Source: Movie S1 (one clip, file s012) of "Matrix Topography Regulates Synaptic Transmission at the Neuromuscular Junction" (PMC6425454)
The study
The authors grow mouse myoblasts (primary or C2C12 line) into myotubes on Matrigel-coated poly(urethane acrylate) substrates that are flat or carry grooves 200 or 1600 nm wide. They then plate mouse neural stem cells on top, and ask how substrate topography affects the muscle, the neurons and the junctions between them.

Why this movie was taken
It belongs to the functional tests, in which cultures are filmed on an inverted microscope while glutamate (excitatory neurotransmitter) or curare (acetylcholine receptor blocker) is added. Control cultures had no neural stem cells. This clip probably shows a grooved substrate; the cell type, groove width, drug and presence of neural cells are not labelled. It is transmitted light, with no fluorescent marker; colours report nothing. Single panel with a black border. Recorded at 30 fps; no clock, scale bar or stated time of drug addition.

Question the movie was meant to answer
Do the myotubes move or contract, where, and does this change during the clip?

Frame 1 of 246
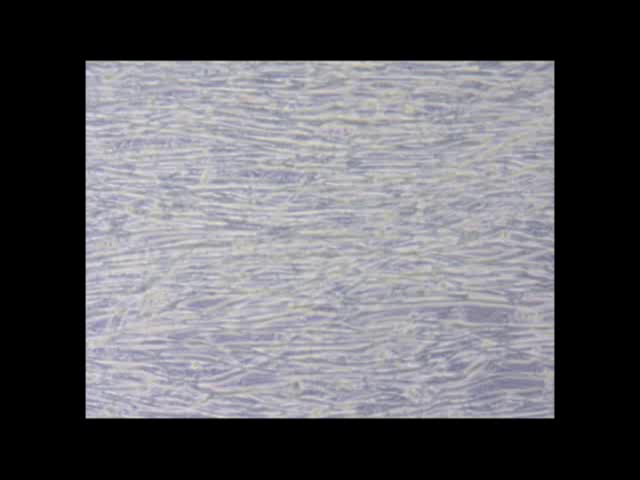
The muscle cells here have built a dense, nearly confluent sheet in which long, thin cells lie almost parallel, as expected when myoblasts sense grooves through their adhesions, elongate along them and fuse end to end into multinucleated myotubes. The shared axis across the field fits a grooved substrate. Some bundles run obliquely or splay around small cell-free gaps, so local crowding probably competes with the groove cue. Contrast comes only from refraction at cell edges, so nuclei, sarcomeres and any thin neurites from neural stem cells cannot be identified.

In a mature myotube, depolarisation opens calcium release from the sarcoplasmic reticulum, and actin and myosin then shorten the cell along its length. In a working co-culture, glutamate should excite the neurons, which release acetylcholine onto myotube receptors; curare blocks those receptors. Curare should therefore stop nerve-driven twitching but spare contractions the myotubes generate themselves. Which condition applies here is unknown.

One frame cannot show whether the cells are contracting. The sheet looks intact and attached, with extended cells and no widespread rounding or peeling. Parallel alignment should let any shortening add up along one axis, with attached neighbours dragged passively, so the test is whether particular myotubes shorten and return repeatedly.

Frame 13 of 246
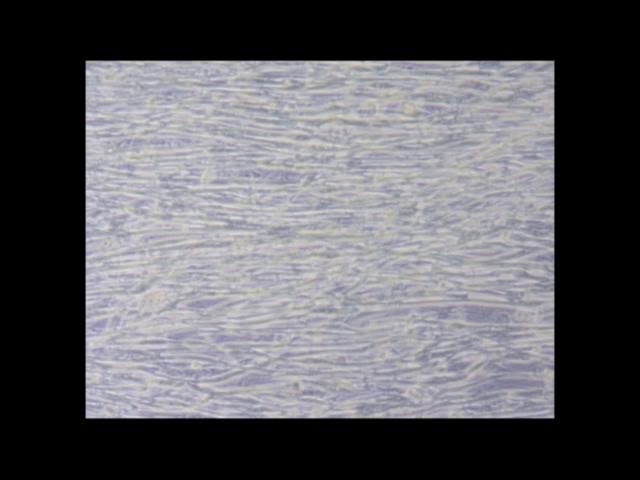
Most of the sheet is at rest over these 0.4 s: the oblique bundles, the edges of the cell-free gaps and the small round bodies among the cells hold their positions. The possible exception is a narrow strip of packed cells between the broad granular cell and the pointed end of the large gap. It seems to lie slightly to one side in the first image and to settle back at once, as a myotube relaxing from a twitch would. The first image is poorly rendered by the compression, so one such step is a lead, not an established contraction.

The picture is renewed only about five times a second, so a twitch lasting a few tenths of a second would appear in one or two images. No strong contraction or sustained shortening moves the wider sheet. If the strip is active, it should move aside and return again; if it never does, the apparent step was only the video settling.

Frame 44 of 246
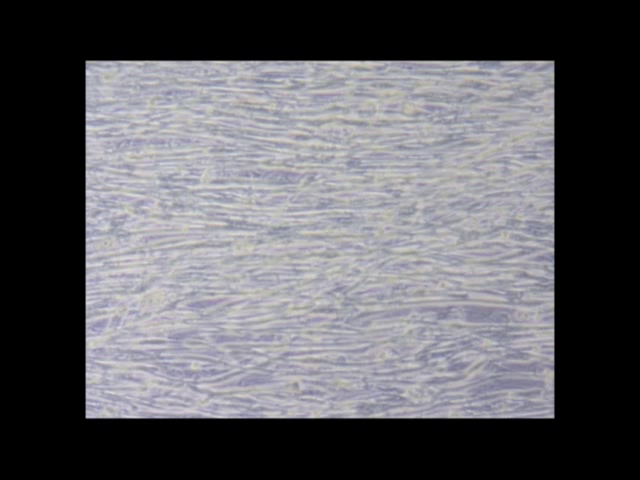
One narrow strip of myotubes twitches twice while the rest of the sheet stays quiet. The packed cells between the broad granular cell and the pointed end of the large gap move sideways toward the upper sheet at about 0.4 s and again at about 1.0 s, each time by roughly a fifth of a round cell's width, and are back in place 0.2 s later. The moving strip follows the fibre axis for about a fifth of the field, as one myotube or a small bundle would, and cells beyond it hardly move.

Repeated departure and return to the same place fits contraction better than crawling, stage motion or compression noise. The strip is slightly oblique and anchored at both ends, so shortening probably pulls it taut and makes it bow sideways. An interval of 0.6 s is a plausible rate: in another nerve-muscle co-culture, unstimulated myotubes contracted about 1.2 times a second, and cultures without nerve did not contract (PMC7599749). Whether a nerve drives this strip is not visible here.

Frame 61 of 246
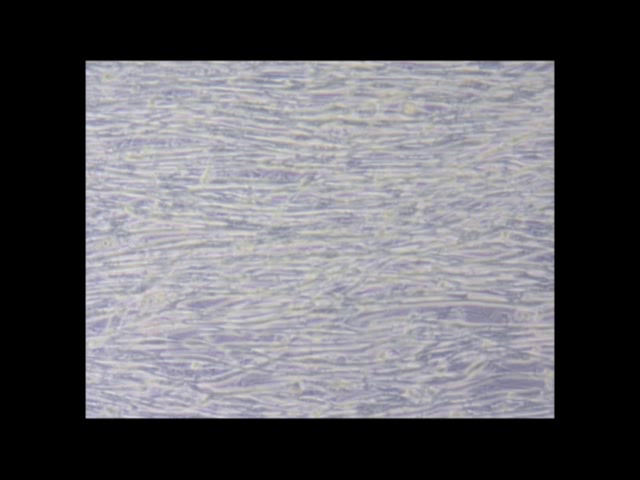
The same strip of myotubes twitches a third time, at about 1.6 s. The packed cells between the broad granular cell and the pointed end of the large gap shift sideways by nearly the same amount as before, stay there for one 0.2 s image, and return. The interval from the previous twitch is again 0.6 s, so this is now a rhythm. Cells bordering the elongated gaps, the crossing oblique bundles and the small dark body among the lower cells hold still.

A steady interval and a constant amplitude suggest one excitable unit firing regularly and relaxing fully each time, which requires working sarcomeres and calcium reuptake in those cells. Its neighbours do not join, so excitation stays within the strip. This agrees with C2C12 cultures in which exciting one myotube raised no calcium response in adjacent cells (PMC5593883). With about five images a second, the true rate could be faster than it appears, and pacing by a nerve cannot be told from self-pacing.

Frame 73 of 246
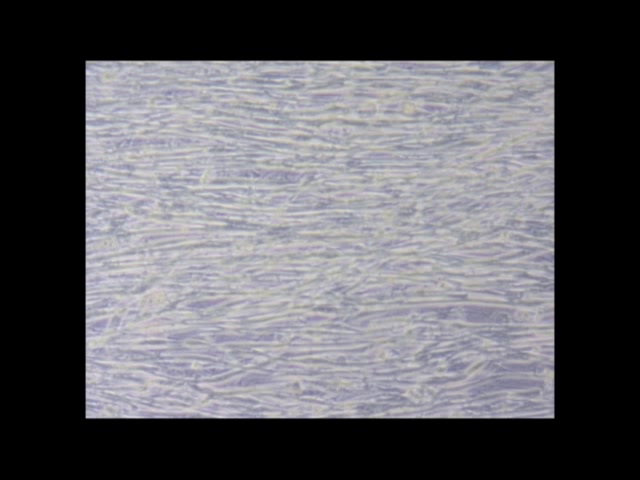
The rhythmic strip twitches a fourth time, beginning at about 2.2 s. The packed cells between the broad granular cell and the pointed end of the large gap are again moved sideways toward the upper sheet and are still displaced at the end of this 0.4 s. The rest of the sheet, including the gap margins, the crossing bundles and the small dark body among the lower cells, keeps its position.

The interval is once more 0.6 s and the displacement about the same, so the unit shows no sign of fatigue or of recruiting its neighbours. Those neighbours must be either quiescent or developing tension without shortening, because adhesions and tight packing would let a weak contraction stay almost isometric. A receptor block by curare would stop nerve-driven twitches but spare contractions started by the muscle itself, so this rhythm alone does not tell which drug, if any, is present.

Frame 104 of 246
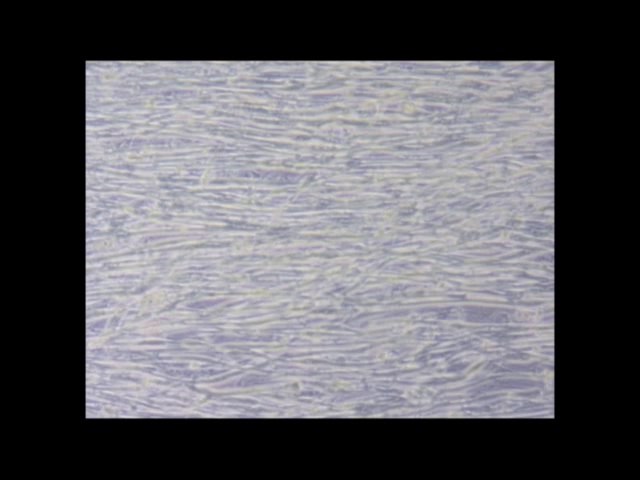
The local rhythm falters in this second, and a second, broader movement begins at its end. The strip between the broad granular cell and the pointed end of the large gap relaxes at about 2.4 s and misses the twitch due at about 2.8 s. It then twitches more weakly at about 3.2 s, one second after the last. A skipped and then smaller beat suggests failing excitation or more resistance from neighbours.

At the same moment, myotubes at the edge of the sheet beyond the lower gaps start to slide along the fibre axis toward the end with the crossed thin processes. The movement is small, up to about a fifth of a round cell's width, and at 3.4 s it involves about a tenth of the sheet; the upper strip has not moved, so the stage is not shifting. Unlike the twitches it does not return in the next image. It could be shortening of cells near or beyond that edge, pulling these passively along; nothing shows what set it off.

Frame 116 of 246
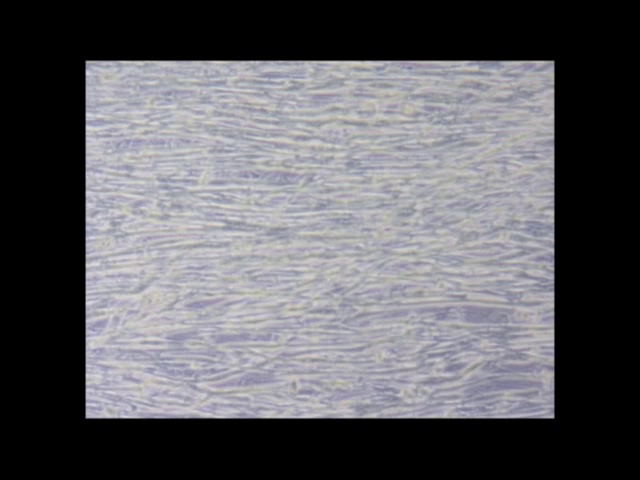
A broad contraction now spreads into the sheet from its edge beyond the lower gaps. Over this 0.4 s, myotubes there are drawn along the fibre axis toward the end with the crossed thin processes, by up to half a round cell's width in the rows farthest from the upper strip. The share of the sheet clearly displaced rises from about a tenth to more than two fifths. The round cell below the large gap is carried with them, while the round cell in the upper strip has not moved, so this is tissue deformation and not a stage shift.

The end with the crossed thin processes moves first, and the cells farther along the same rows follow. Those lying ahead are at first slightly stretched, as expected if active myotubes shorten and drag quiet neighbours before these fire. The twitching strip now lies close to the advancing movement. What drives the spread is not visible: a stimulus arriving from that side, or cell-to-cell relay, would both fit.

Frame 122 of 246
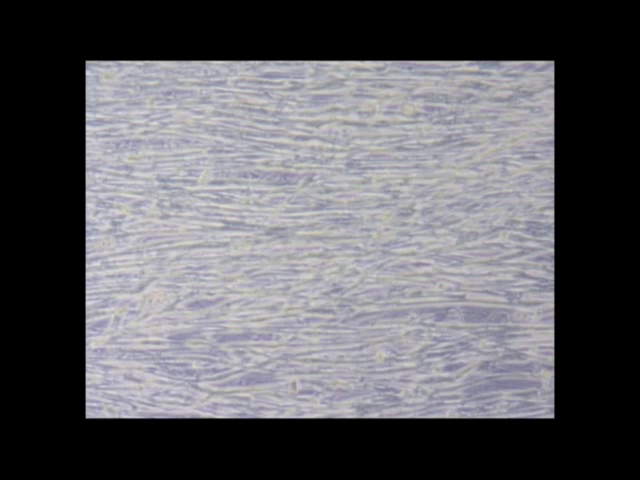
The contraction front moves on toward the middle of the sheet in this 0.2 s. Both upright bright cells of the upper gap and the packed cells above the large gap are drawn a little farther along the axis, toward the end with the crossed thin processes, and more than half of the sheet is now displaced. In the rows nearest the edge where the movement began, the two ends behave differently. Cells toward the large gap are still pulled inward, while those toward the crossed processes reverse and move the opposite way. The two ends of these rows therefore approach each other, which is net shortening along the fibres.

Stretch ahead and shortening behind is what a travelling wave of active contraction would produce, because each newly active group pulls on quiet cells and is then pulled back as the next group fires. The round cell in the upper strip is still essentially in place. The strip that twitched earlier is carried along and settles on the side to which it used to twitch.

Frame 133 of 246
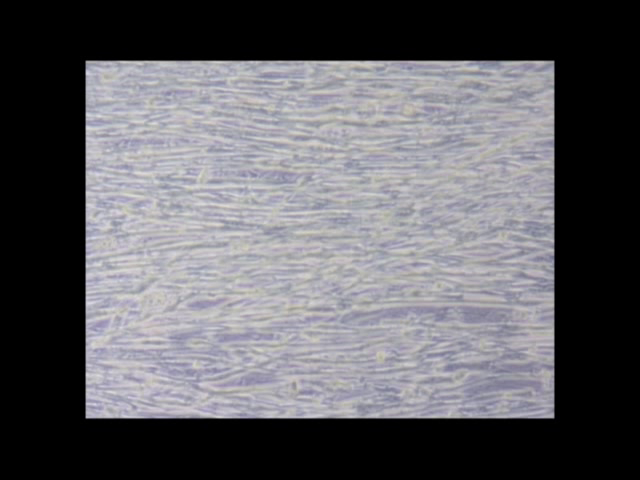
The contraction keeps climbing through the sheet over this 0.4 s. The myotubes around the upper gap, with both upright bright cells, and the packed cells above the large gap are pulled along the axis by about a quarter of a round cell's width from rest. About three quarters of the sheet is now displaced. The lower rows, where the movement began, are already partly returning: the broad granular cell is back near its starting place, and the round cell below the large gap is moving back.

A zone of movement that advances on one side while recovering on the other is a travelling wave. The order of events is therefore informative: neighbouring rows fire one after another and not together, which argues against one shared trigger such as a vibration or a tug on the dish. Recovery in the lower rows is incomplete, so some shortening is being held there. The upper strip's round cell has not clearly moved.

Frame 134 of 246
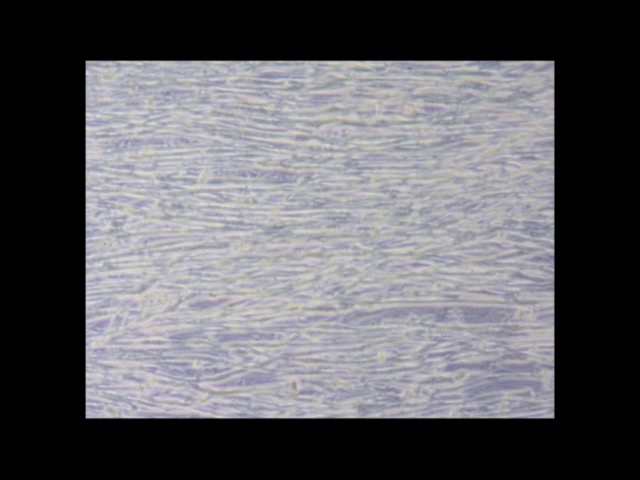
The wave of contraction advances a further step between these two frames. The pair of small bright bodies in the middle of the sheet and the packed cells beyond the large gap move slightly farther along the axis toward the end with the crossed thin processes, while the upright bright cell holds the displacement it already had. The broad granular cell, in rows the front has passed, moves slightly the other way. Different rows doing different things in the same image rules out a shift of the stage.

The step looks instantaneous because a new picture is delivered only about every 0.2 s, so it gathers movement over that time and does not show a 33 ms twitch. Its size, about a tenth of a round cell's width, is what the slow advance would predict. Cells in the middle of the sheet are near the peak of their pull while those in the upper strip have barely begun, which keeps the row-by-row order of the wave.

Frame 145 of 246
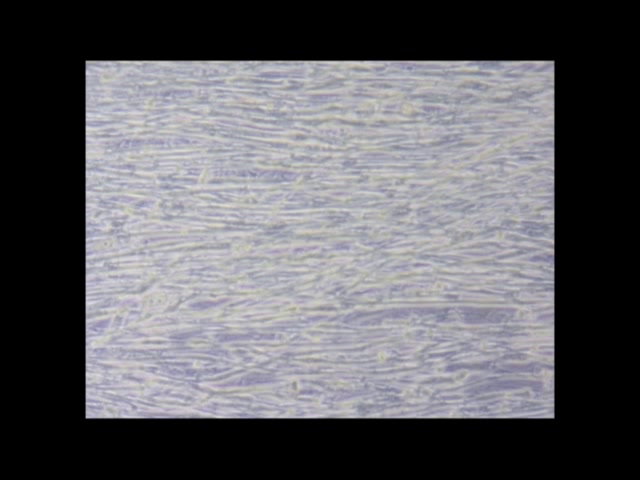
The front of contraction reaches the upper part of the sheet in this 0.4 s. The pair of bright bodies above the large gap is now pulled along the axis by about half a round cell's width. The round cell in the upper strip begins to follow in the same direction. Meanwhile the upright bright cell, nearer the end with the crossed thin processes, has started back toward its resting place, so the myotubes between these points are shortening.

Shortening along the rows in the middle of the sheet is now close to 2% of their length, a sizeable change for adherent cells, since anchoring converts much of the force into tension. The end with the crossed processes again leads and the other end follows, so within each row the activity travels along the fibres too. That is slow for an action potential, which raises calcium throughout a cultured myotube in under 25 ms (PMC5593883). One impulse within single fibres would therefore not explain it; successive activation of many cells could.

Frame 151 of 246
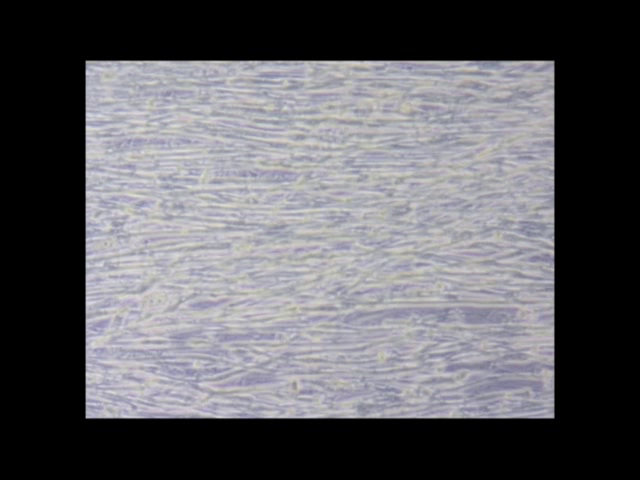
Myotubes in the upper half of the sheet shorten as the contraction reaches them. Between the first two frames, when a new image arrives, the round cell in the upper strip is drawn back along the shared axis by a further step, to about a quarter of its own width from rest. The packed cells above the large gap move the same way by more than half a round cell's width. The upright bright cell toward the other end moves slightly in the opposite direction as it recovers from its earlier pull, so the myotubes between them are shortening.

The lower rows barely move now, because the front has passed them, and that excludes a stage shift. Opposed movement of two ends fits sarcomeres shortening between them, and the order of rows fits the wave already followed from the lower edge. The abrupt step and hold reflect the 0.2 s image spacing. Nothing here shows whether nerve, drug or muscle started it.

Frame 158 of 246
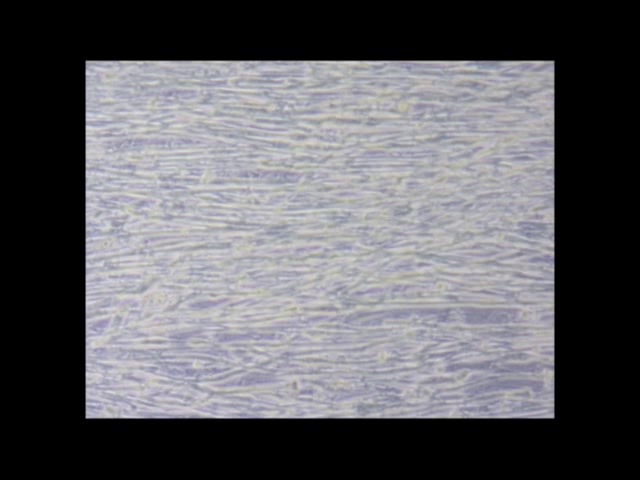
The contraction peaks in the upper part of the sheet. The round cell of the upper strip is drawn farther along the axis in two steps, to more than half its own width from rest. The packed cells below it, toward the end with the large gap, are displaced even more, by about three quarters of that width. The upright bright cell has returned to its resting position, and the lower rows hold still, so the whole field is not moving.

Averaged along the rows of the upper sheet, the fibres are shortened by about 2 to 3% of their length, with stronger shortening in places. Behind the front, the middle rows begin to lengthen again. The rise over successive images, about half a second for the round cell, is slower than a single brief twitch. It suits summed contractions, prolonged calcium release or gradual recruitment of neighbouring myotubes, and these cannot be separated without a calcium signal.

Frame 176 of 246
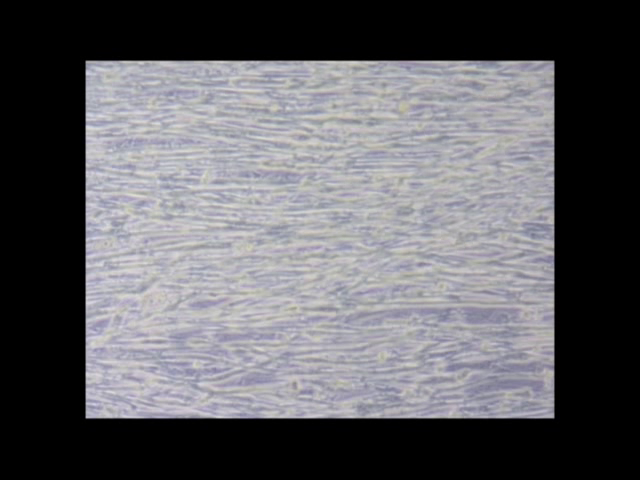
The contraction begins to relax from the middle rows upward while the upper strip still holds its tension. Over this 0.6 s, the packed cells above the large gap and the pair of bright bodies beside them move back along the axis by about a quarter of a round cell's width, away from the end with the crossed thin processes. The round cell in the upper strip stays near its most displaced position and only just starts to return. The lower rows are steady.

Relaxation thus follows the same row-by-row order as the pull, as expected if each group of myotubes clears its calcium at its own time after activation. The upper strip's hold of roughly half a second is longer than a single twitch and suggests maintained activation or slow calcium reuptake, perhaps in immature fibres. Passive elastic recoil of stretched neighbours probably helps the return. No second front enters the field, so the wave is so far a single event.

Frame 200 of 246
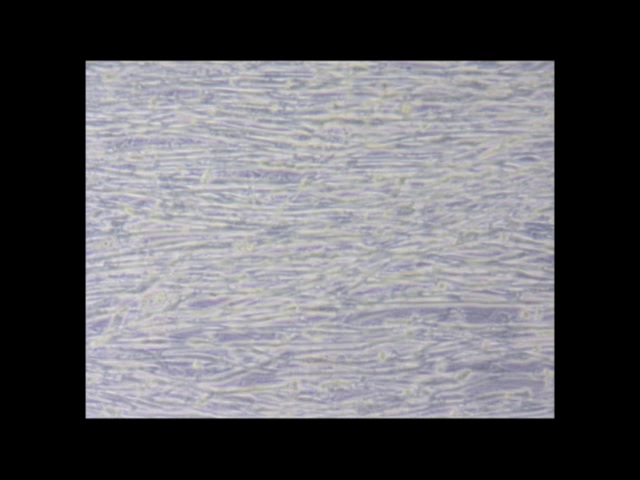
The upper strip relaxes gradually over this 0.8 s. Its round cell moves back along the axis to about half of its peak displacement, mostly in the first half second, and the packed cells below it lengthen with it. The lower rows, the broad granular cell and the large gap keep their positions, so the return is local tissue recoil. At the very end, the lowest rows become briefly blurred in a single image, which is an image disturbance and not a contraction.

This completes the shortening-and-relaxation sequence in the upper sheet. Relaxation lasts about a second, much slower than the recovery of the earlier local twitches, so the two activities differ. The wave involved many cells pulling against shared adhesions, and their calcium probably fell at different times. The return is still incomplete, as in the lower rows: some myotubes remain shortened, by a held contraction or because anchorage slipped and the sheet settled in a new arrangement.

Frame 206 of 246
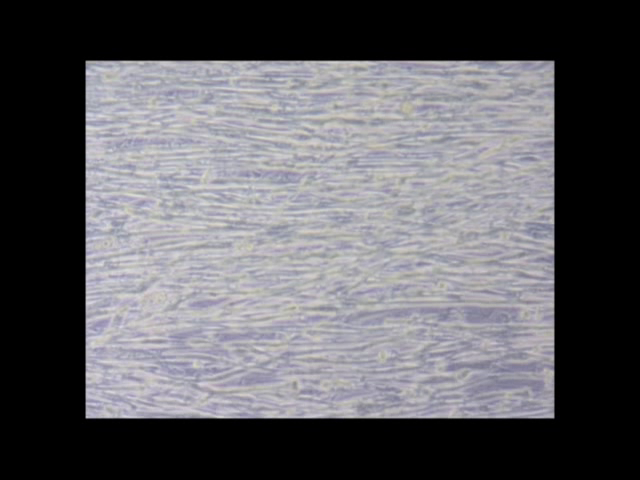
The upper strip continues to relax slightly over this 0.2 s: its round cell moves back a little farther along the axis, and the rows around it lengthen by a few tenths of a percent. The upright bright cell, the broad granular cell and the ends of the large gap hold. Outlines around the lower gaps and the small dark body there become crisp again, as the blur of the previous image clears, without these cells being displaced.

The decline is slowing, as expected when elastic recoil and falling myosin tension approach balance with the adhesions. No new contraction starts in this window. The strip between the broad granular cell and the large gap, which twitched every 0.6 s early in the clip, also stays still, although 0.2 s is too short to judge a rhythm of that kind by itself.

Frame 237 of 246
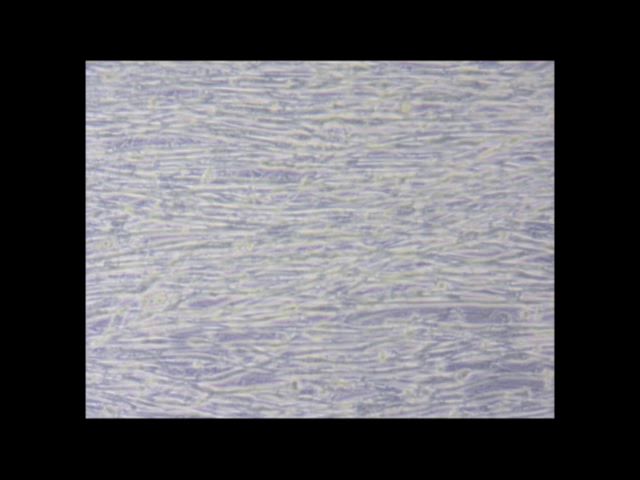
The sheet settles into a partly shortened state during this second. The upper strip's round cell first holds, then drifts slowly back toward the upright bright cell by about a tenth of its own width, and the upper rows as a whole shorten very slightly with it. This is far smaller and slower than the wave, so weak residual activity, creeping tension or passive settling would all explain it; it is not a second wave. The large gap, the crossed thin processes and the lower round cells hold still.

The strip beside the large gap is now silent as well: at its earlier rhythm, it should have twitched once or twice in this window and it does not. It rests on the side to which it used to twitch. After the wave its cells may be refractory, blocked, or held in contraction and unable to shorten further. The movie cannot choose among these, and its link to a drug or nerve remains unknown.

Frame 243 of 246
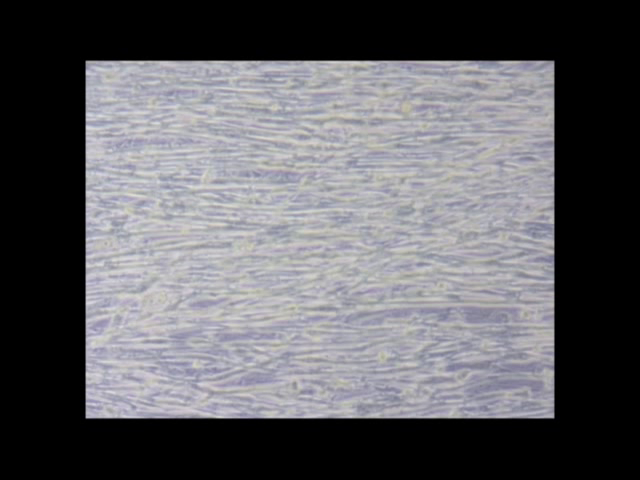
The myotubes show no resolvable movement over this last 0.2 s. The upper strip's round cell, the upright bright cell and the cells around the large gap keep their positions, so neither the wave nor the local twitching resumes. Most rows remain about 0.5 to 1% shorter along the fibre axis than at the start, and the round cell still lies about a quarter of its width from its original place.

A lasting offset after active shortening suggests a held contraction, as persistently raised calcium would cause, or adhesions that slipped under load; passive settling alone would not have needed the preceding wave. Over 8.1 s, the sheet has therefore shown a local rhythmic twitch, one travelling contraction and then near-rest, without peeling or rounding. No drug addition is marked, and no nerve can be identified, so the sequence cannot be assigned to glutamate, curare or innervation from this clip alone.

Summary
Myoblasts on grooves elongate along them and fuse into parallel myotubes, so sarcomere shortening should pull along one shared axis. Here a dense, aligned sheet shows three phases in 8.1 s.

From the start to about 3.3 s, most of the sheet rests, but one narrow strip between the broad granular cell and the large gap twitches sideways and returns. It does so at about 0.4, 1.0, 1.6 and 2.2 s, then misses a beat and twitches weakly at 3.2 s. From about 3.2 s, a contraction enters from the edge of the sheet beyond the lower gaps. It travels row by row to the upper strip by about 5.2 s, and along the fibres from the end with the crossed thin processes toward the end with the large gap. Cells ahead are dragged and slightly stretched; those behind shorten, by 2 to 3% at the peak. Relaxation takes about another second in the upper sheet and is incomplete. From about 6.8 s, the sheet is nearly still, most rows remain 0.5 to 1% shorter, and the strip no longer twitches.

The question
The movie answers the question clearly for movement: myotubes contract, and their behaviour changes twice. Frames 12 and 18, or 30 and 36, show a local twitch. Frames 98, 116, 134, 146 and 158 show the wave crossing the sheet, and frames 176, 200 and 243 show relaxation to an offset position. Rows move at different times while others stay still, so stage motion is excluded; new images arrive only about five times a second, so timing is good to about 0.2 s. The cause is not answered: no drug addition is marked, and neither nerve nor receptor is visible. Another unlabelled clip from the same paper shows a flash and a whole-field shift, probably liquid being added, followed about a second later by shortening that spreads from one edge. The wave here resembles that response, so an added stimulus is plausible, but no such flash occurs in this clip.

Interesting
1. The wave is slow. It crosses the rows in roughly 2 s, a few hundred micrometres per second if the round cell is of ordinary size (a guess; there is no scale bar). An action potential raises calcium throughout a cultured myotube in under 25 ms, and exciting one C2C12 myotube did not excite its neighbours (PMC5593883). A stimulus spreading through the medium, relay by neurites or other cells, or mechanical triggering would fit better than a single impulse. Confidence in the wave is high, in its cause low. Calcium imaging with a dye marking the added solution, with and without curare, would separate these.

2. One strip beats about every 0.6 s before the wave and never afterwards. In another co-culture, spontaneous contraction ran at about 1.2 per second, was absent without nerve, was reversibly stopped by curare and was increased by glutamate (PMC7599749). The rhythm here could be nerve-driven or intrinsic; silence afterwards could be block, refractoriness or held contraction. Confidence in the rhythm is fairly high, in its origin low. Curare before the rhythm starts, and longer filming afterwards, would test this.

3. The sheet does not return fully. Held contraction from raised calcium or slipped adhesions could leave it shortened. Confidence in the offset is high. Washing out the stimulus, a myosin inhibitor and traction-force mapping would show whether tension is still active.

